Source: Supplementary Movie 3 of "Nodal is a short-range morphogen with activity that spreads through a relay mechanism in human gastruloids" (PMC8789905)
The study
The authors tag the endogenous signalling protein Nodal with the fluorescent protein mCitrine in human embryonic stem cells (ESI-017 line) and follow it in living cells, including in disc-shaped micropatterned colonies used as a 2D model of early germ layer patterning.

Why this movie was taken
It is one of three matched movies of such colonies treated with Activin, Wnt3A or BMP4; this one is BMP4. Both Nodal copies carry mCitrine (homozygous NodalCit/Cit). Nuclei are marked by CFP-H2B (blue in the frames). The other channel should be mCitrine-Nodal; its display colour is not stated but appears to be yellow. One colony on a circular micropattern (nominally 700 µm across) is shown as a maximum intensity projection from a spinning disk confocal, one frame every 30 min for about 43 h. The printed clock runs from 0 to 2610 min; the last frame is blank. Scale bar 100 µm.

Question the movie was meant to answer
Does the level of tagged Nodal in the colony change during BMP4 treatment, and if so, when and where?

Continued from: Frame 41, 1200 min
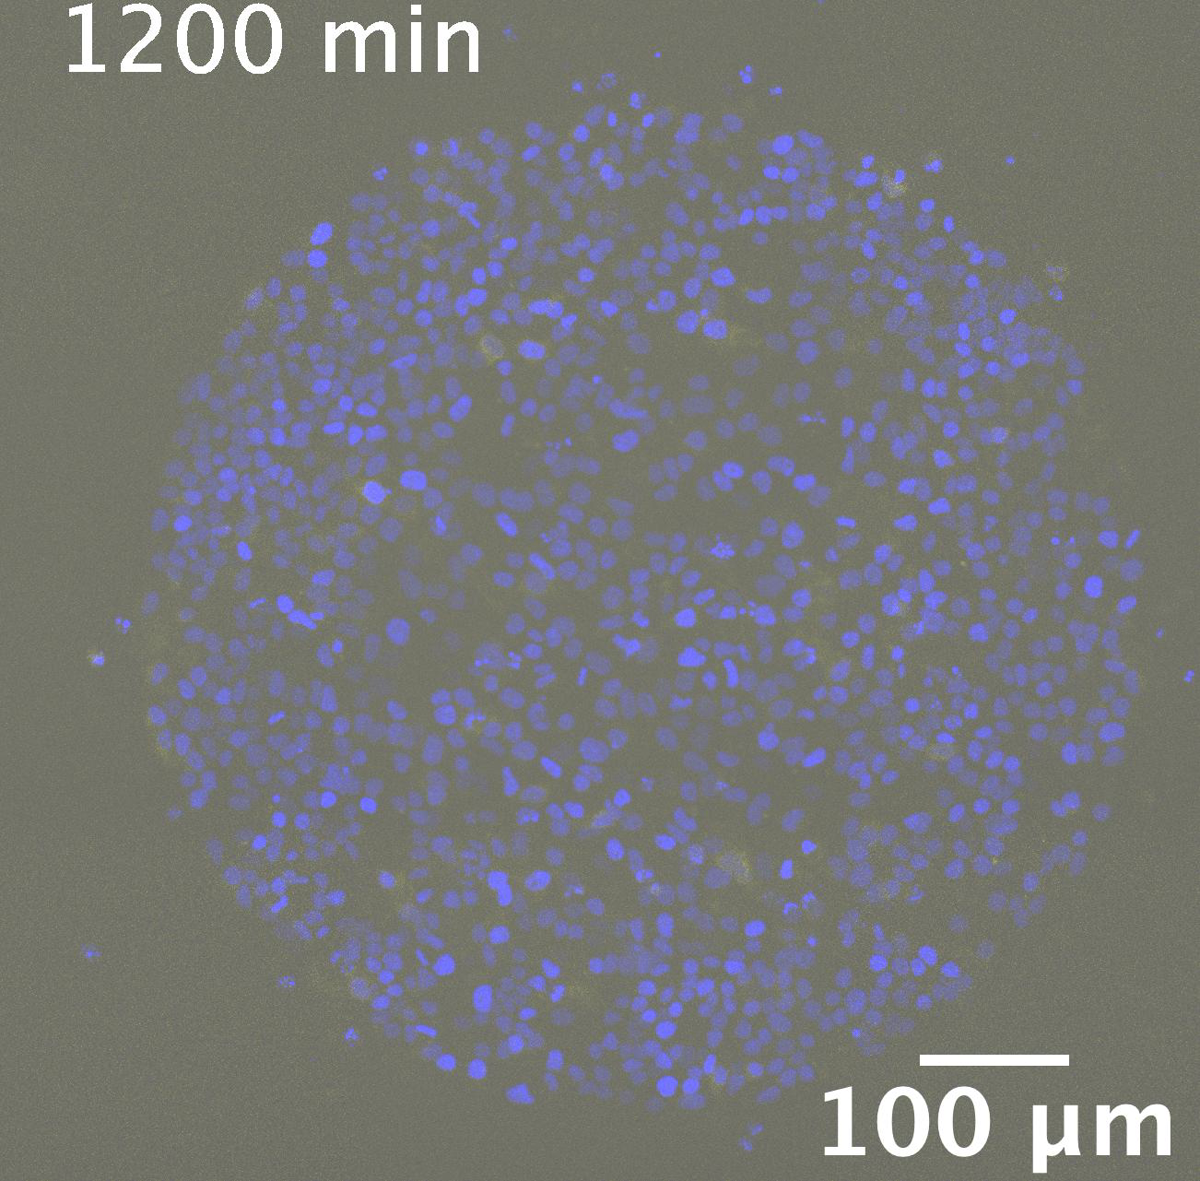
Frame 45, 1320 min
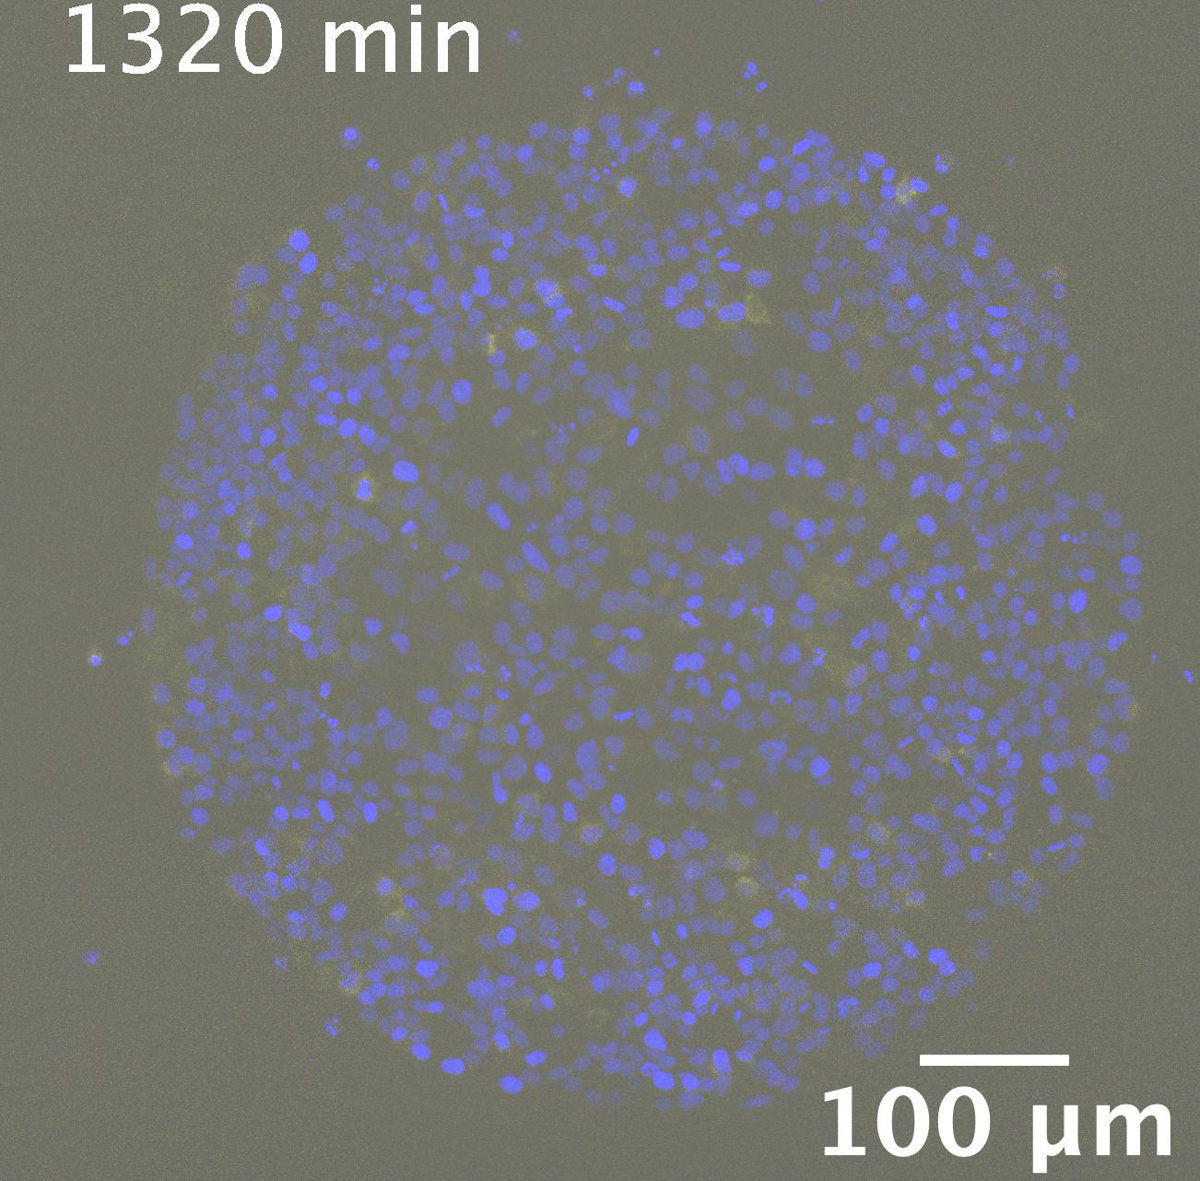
Living cells throughout the colony now probably make mCitrine-Nodal at 22 h, at low level and without a ring. The mean signal rises by about a third to a half within two hours in the centre and outer zone alike, and faint cell-sized patches multiply right of centre, in the upper interior and across the lower interior. One weakly positive cell in the lower interior shows that producers are viable: it rounds up by 1260 min, with mCitrine surrounding a CFP-H2B metaphase plate, and divides by 1290 min into two daughters that keep the signal at 1320 min. Its brighter outline at metaphase may just reflect rounding, which concentrates label in a thicker cell, rather than a burst of synthesis.

A response this broad does not start at the margin and spread. It would fit BMP's initially colony-wide action, known from other work [PMC6814242], or basal Nodal rising everywhere; autofluorescence remains possible for patches beside fragments, including those at the upper-right margin. The colony's outline barely changes, and the central multi-lobed mass still does not divide.

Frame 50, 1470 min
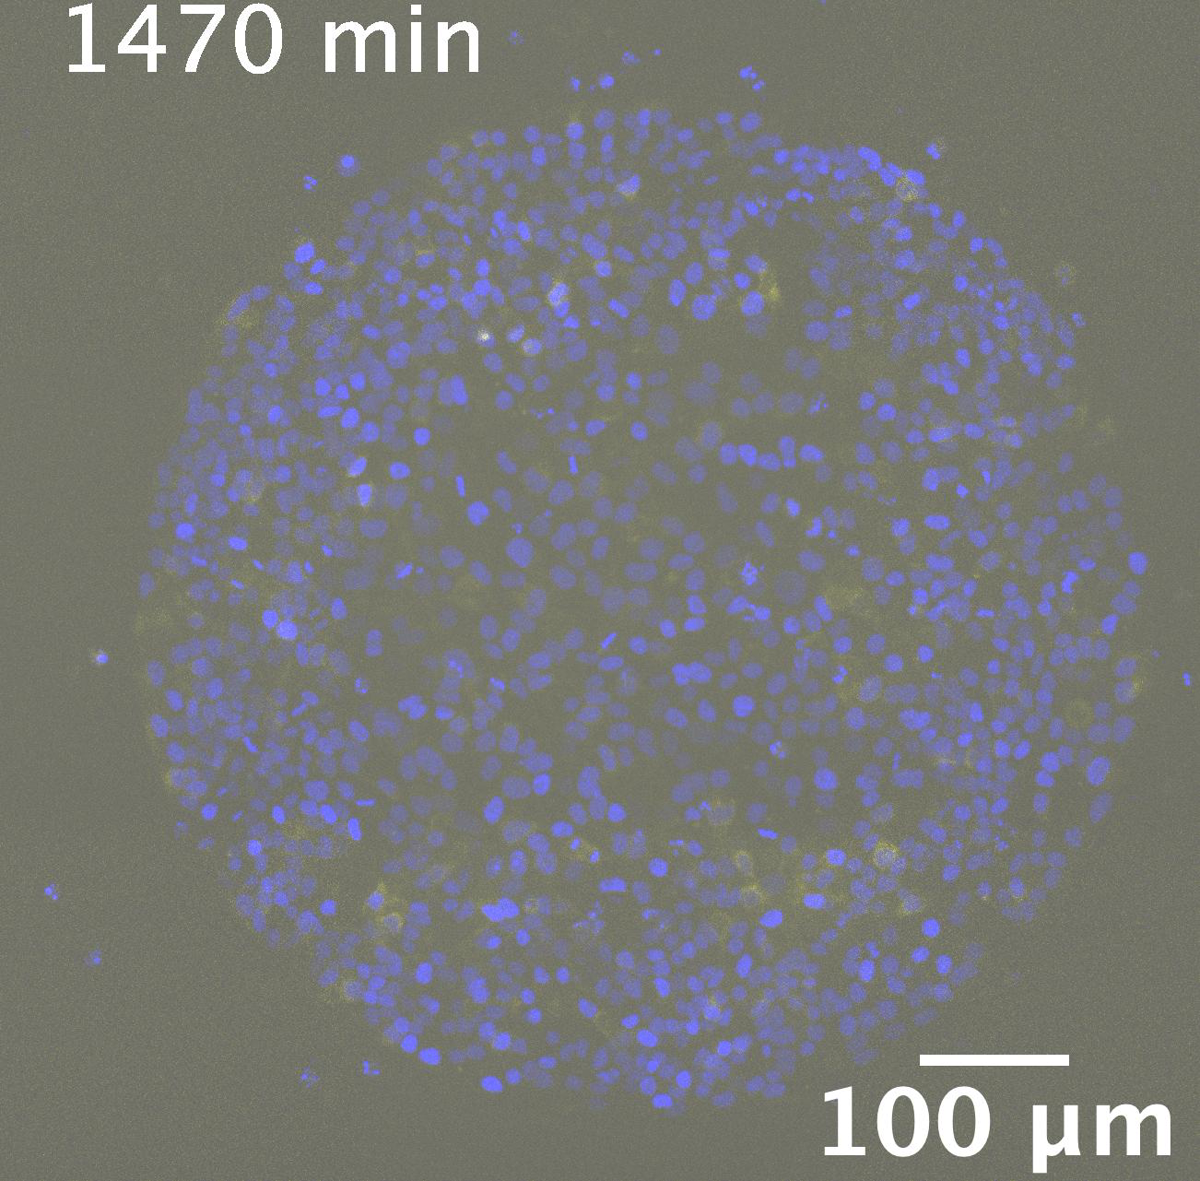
The whole colony is raising its mCitrine-Nodal at 24.5 h, still weakly: the mean signal has grown by about half or more since 1320 min, in the centre as well as in the outer zone. On top of this even rise, some cells stand out. The daughters of the dividing cell in the lower interior and their neighbours strengthen gradually from about 1410 min, and new cell-sized patches appear toward the lower right. Signal often surrounds CFP-H2B nuclei, as expected for a protein passing through the secretory pathway. The brightest cells form a broken arc inside the lower margin, but uneven image background there exaggerates its inner edge, and isolated upper-interior and edge cells are as positive. Individual cells therefore probably cross threshold at different times within a general, low response, possibly helped by Nodal feedback between neighbours.

In the upper-left interior, an mCitrine-outlined cell rounds up around 1350 min and divides by 1410 min, so it too is viable. Nearby, another patch collapses to a bright pinpoint, more consistent with a dying cell. The right-hand indentation shallows as cells occupy it, and the central multi-lobed mass still does not divide.

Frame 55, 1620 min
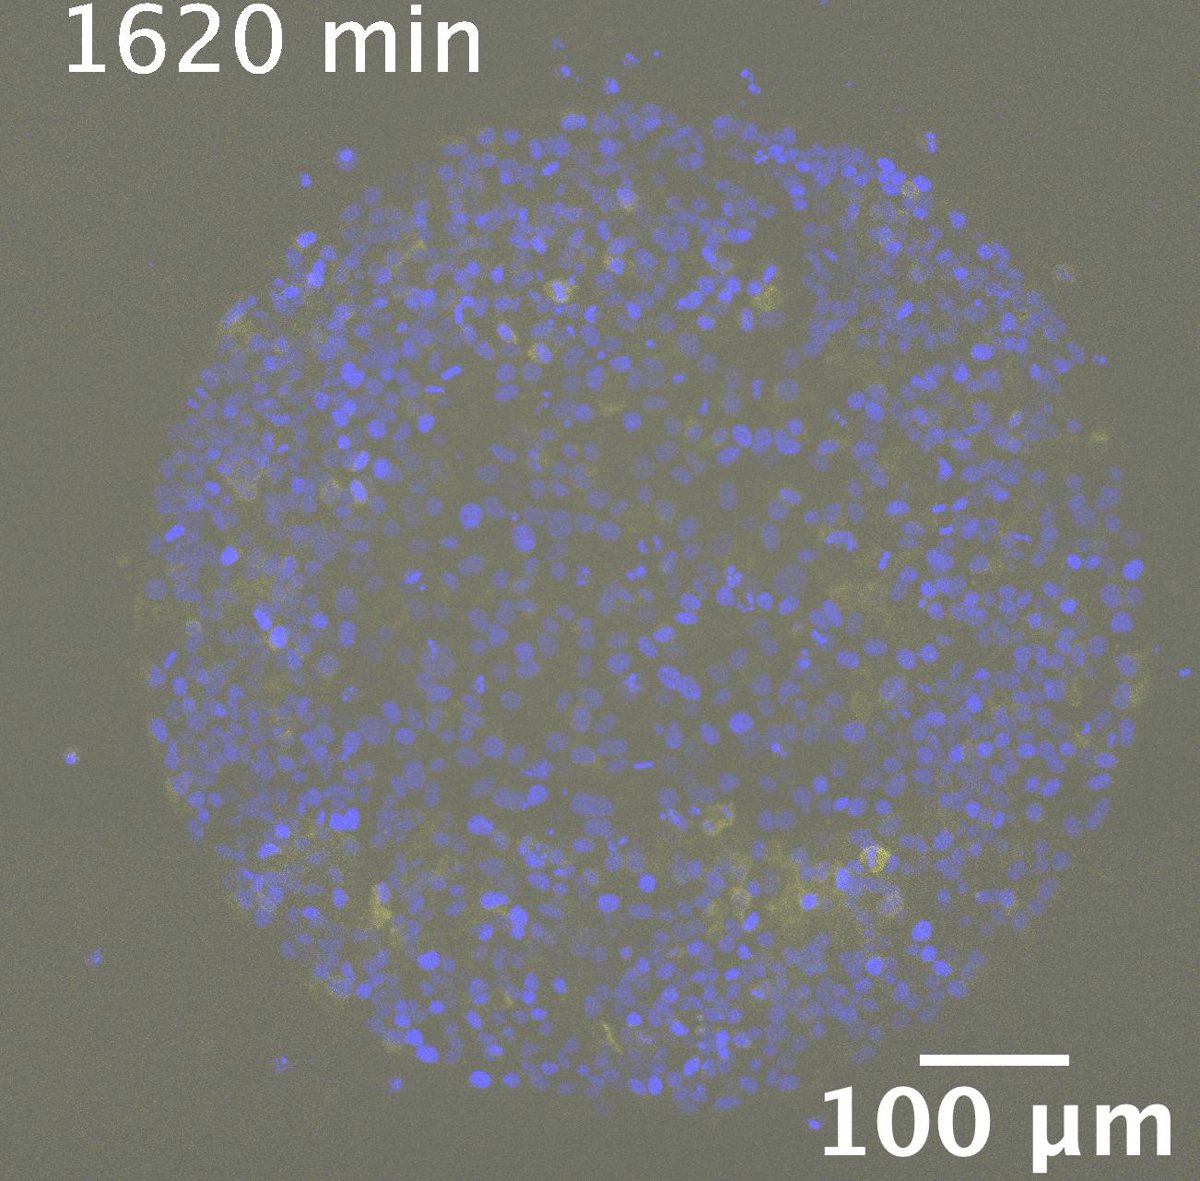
Nodal production is strengthening in two ways at 27 h: dimly across the whole colony and more sharply in local islands. The mean mCitrine signal in the centre has risen by about a quarter since 1470 min and still matches that of the outer zone, with faint signal around many central nuclei. In the lower-right interior, neighbouring positive cells persist and merge into a small, brighter patch, with signal surrounding several intact CFP-H2B nuclei. This persistence suits accumulating secretory protein, and Nodal autoactivation may help neighbours cross threshold together. Lower-left and upper-interior cells also stay positive, as islands rather than a ring.

Not all signal behaves this way. Near the lower margin, one patch brightens at 1500 min, breaks into pieces beside nuclear fragments at 1530 and largely fades, more like a dying cell. Close by, a thin positive streak emerges, perhaps a stretched cell or a process.

The central multi-lobed mass now lies among scattered fragments, supporting death, and new fragments appear in the lower interior by 1590 min. Metaphase plates show that division continues. The outer zone remains clearly more crowded than the centre, about 35 against 27 nuclei per 10,000 µm².

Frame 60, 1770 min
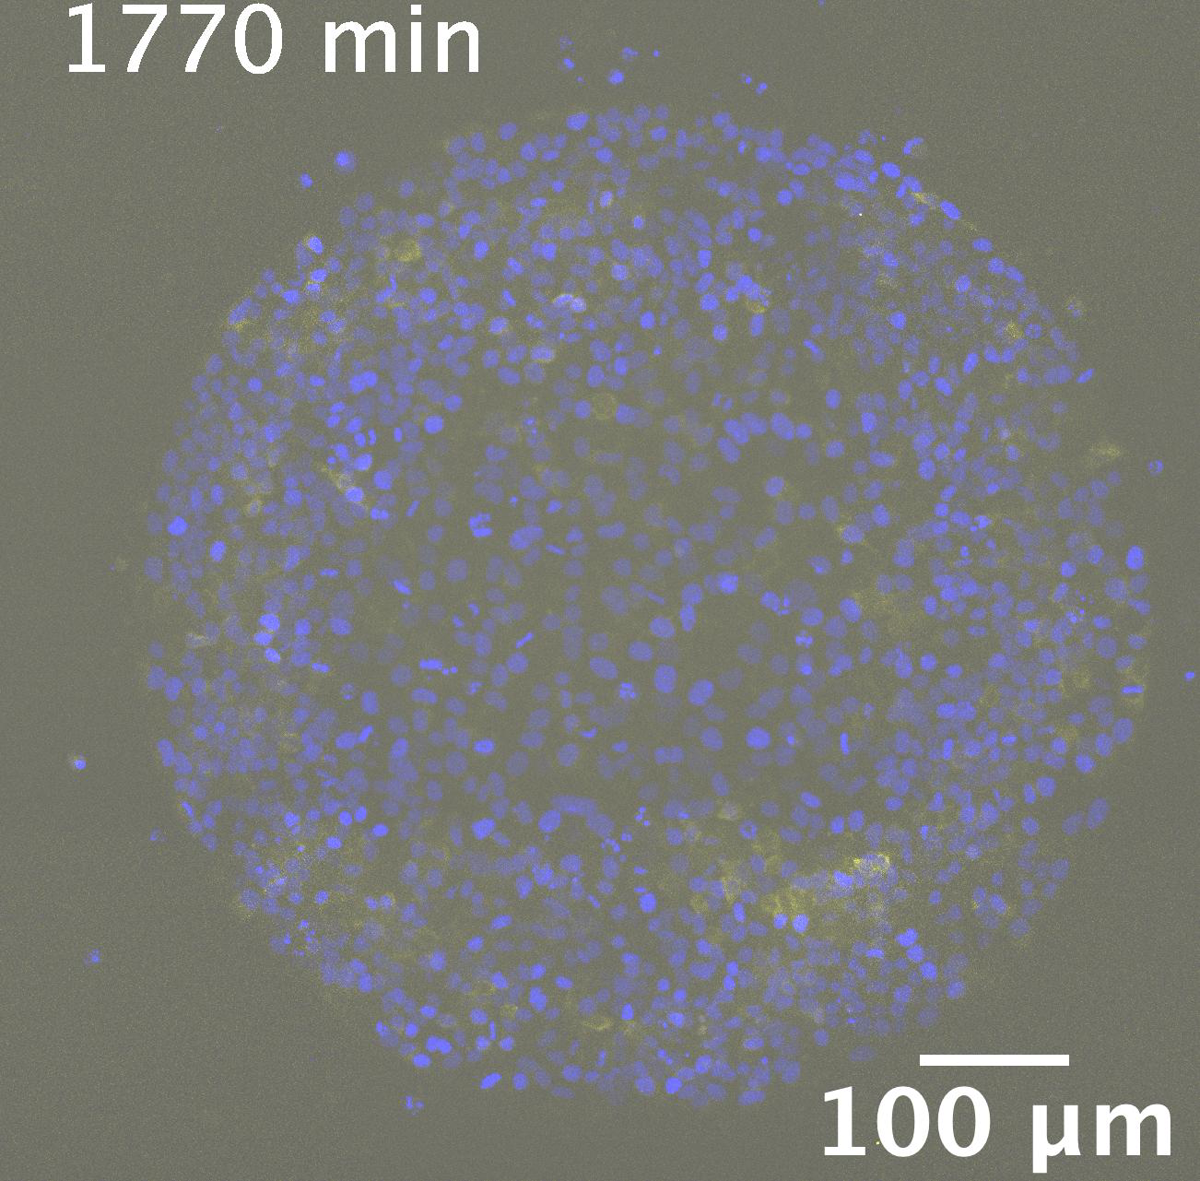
The colony's Nodal response now splits by position at 29.5 h: production keeps rising in the outer zone while the centre stops. Mean mCitrine in the centre levels off at about 1680 min and slips slightly, whereas the zone roughly 50–80 µm inside the margin overtakes it and is nearly half as bright again by 1770. A cue that sustains or amplifies Nodal is probably now confined to the outer zone, as expected if BMP and Wnt have become restricted there, while central cells lose support or meet more inhibitor.

The lower-right island is the strongest part. Its brightest cell, rounded with mCitrine around its nucleus at 1620 min, has become two adjacent positive cells by 1650. Both keep their signal through 1770, so division passes secretory-pathway Nodal to both daughters and enlarges the island without new induction. Around them, the patch gains a net-like texture of cell outlines, brightening modestly from 1680 min. Inheritance, continued synthesis and autoactivation could all contribute. Weak signal is also clearer along the upper-left flank, while scattered interior cells stay faintly positive. Metaphase plates in both zones show that cycling continues, and the colony outline barely changes.

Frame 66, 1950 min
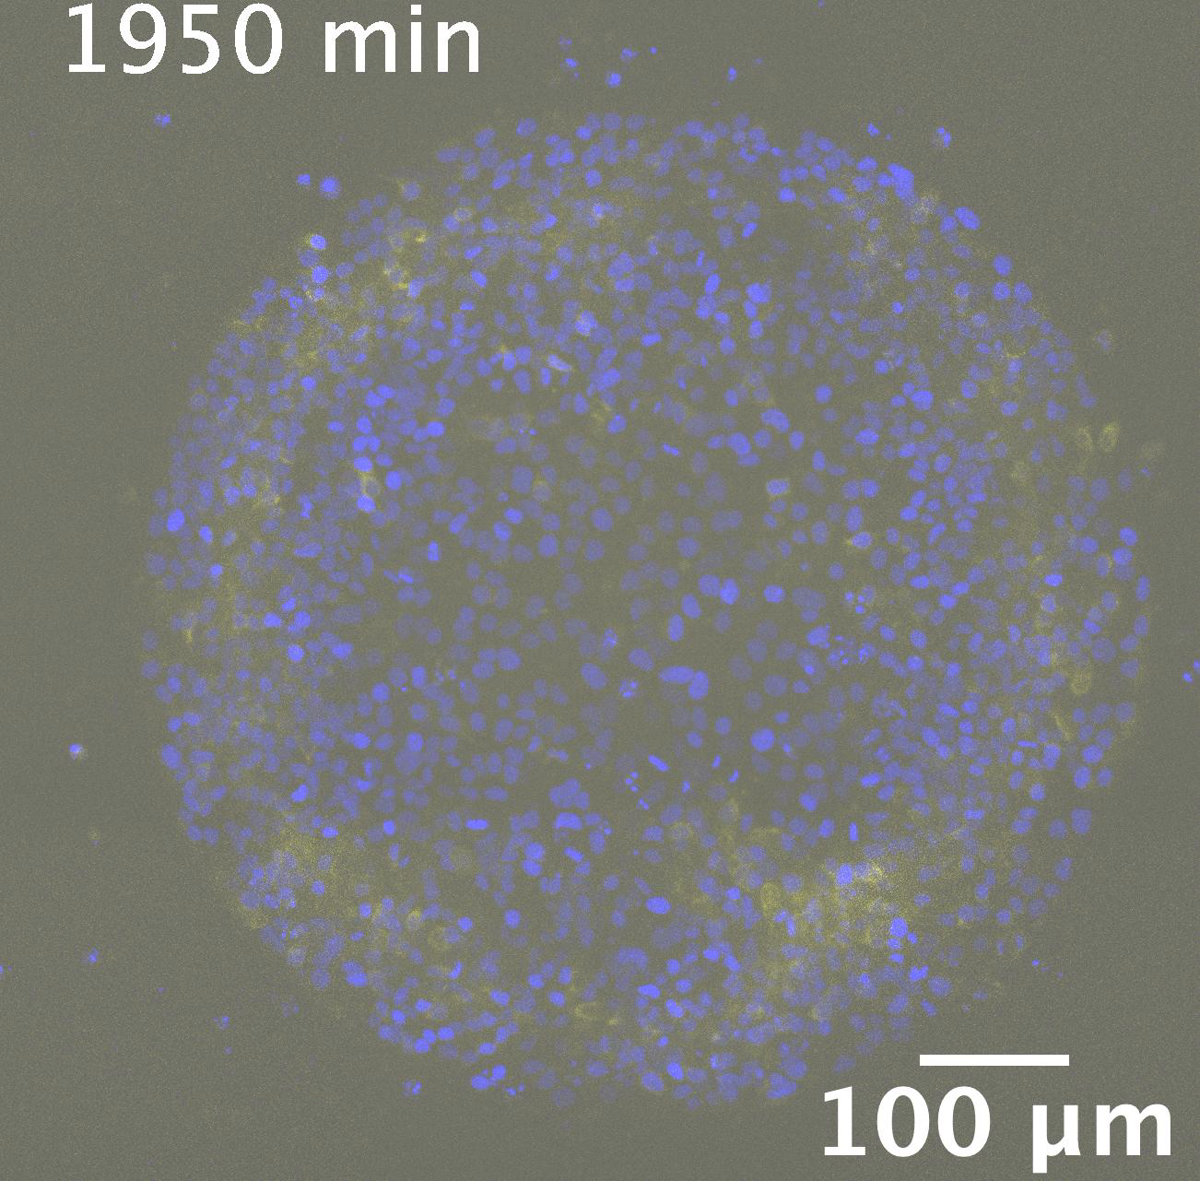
Nodal production is now building around the colony's crowded outer zone, turning the local islands into a broken ring by 32.5 h. mCitrine-Nodal strengthens gradually along the upper-left flank from about 1830 min. It also builds at the lower left and in a line of cell outlines down the right flank, while the lower-right island broadens and brightens. These regions are not in contact, so a single wave spreading from the lower-right island is unlikely. More probably, cells at similar distances from the edge share a cue, with Nodal autoactivation amplifying each patch at its own pace.

Most signal lies roughly 50–100 µm inside the margin, leaving the outermost cells weaker. The centre is not negative: it holds about half the outer zone's mean signal, including faintly positive cells in the upper-left interior, but no longer rises. The ring thus emerges from a broader weak response by selective amplification. In other studies such a ring becomes primitive-streak-like mesendoderm, but these labels do not report fate.

At the right edge, one positive cell rounds up and divides into two positive cells by 1890 min. Cells of the outer zone also start to drift slowly inward, while the colony outline barely changes.

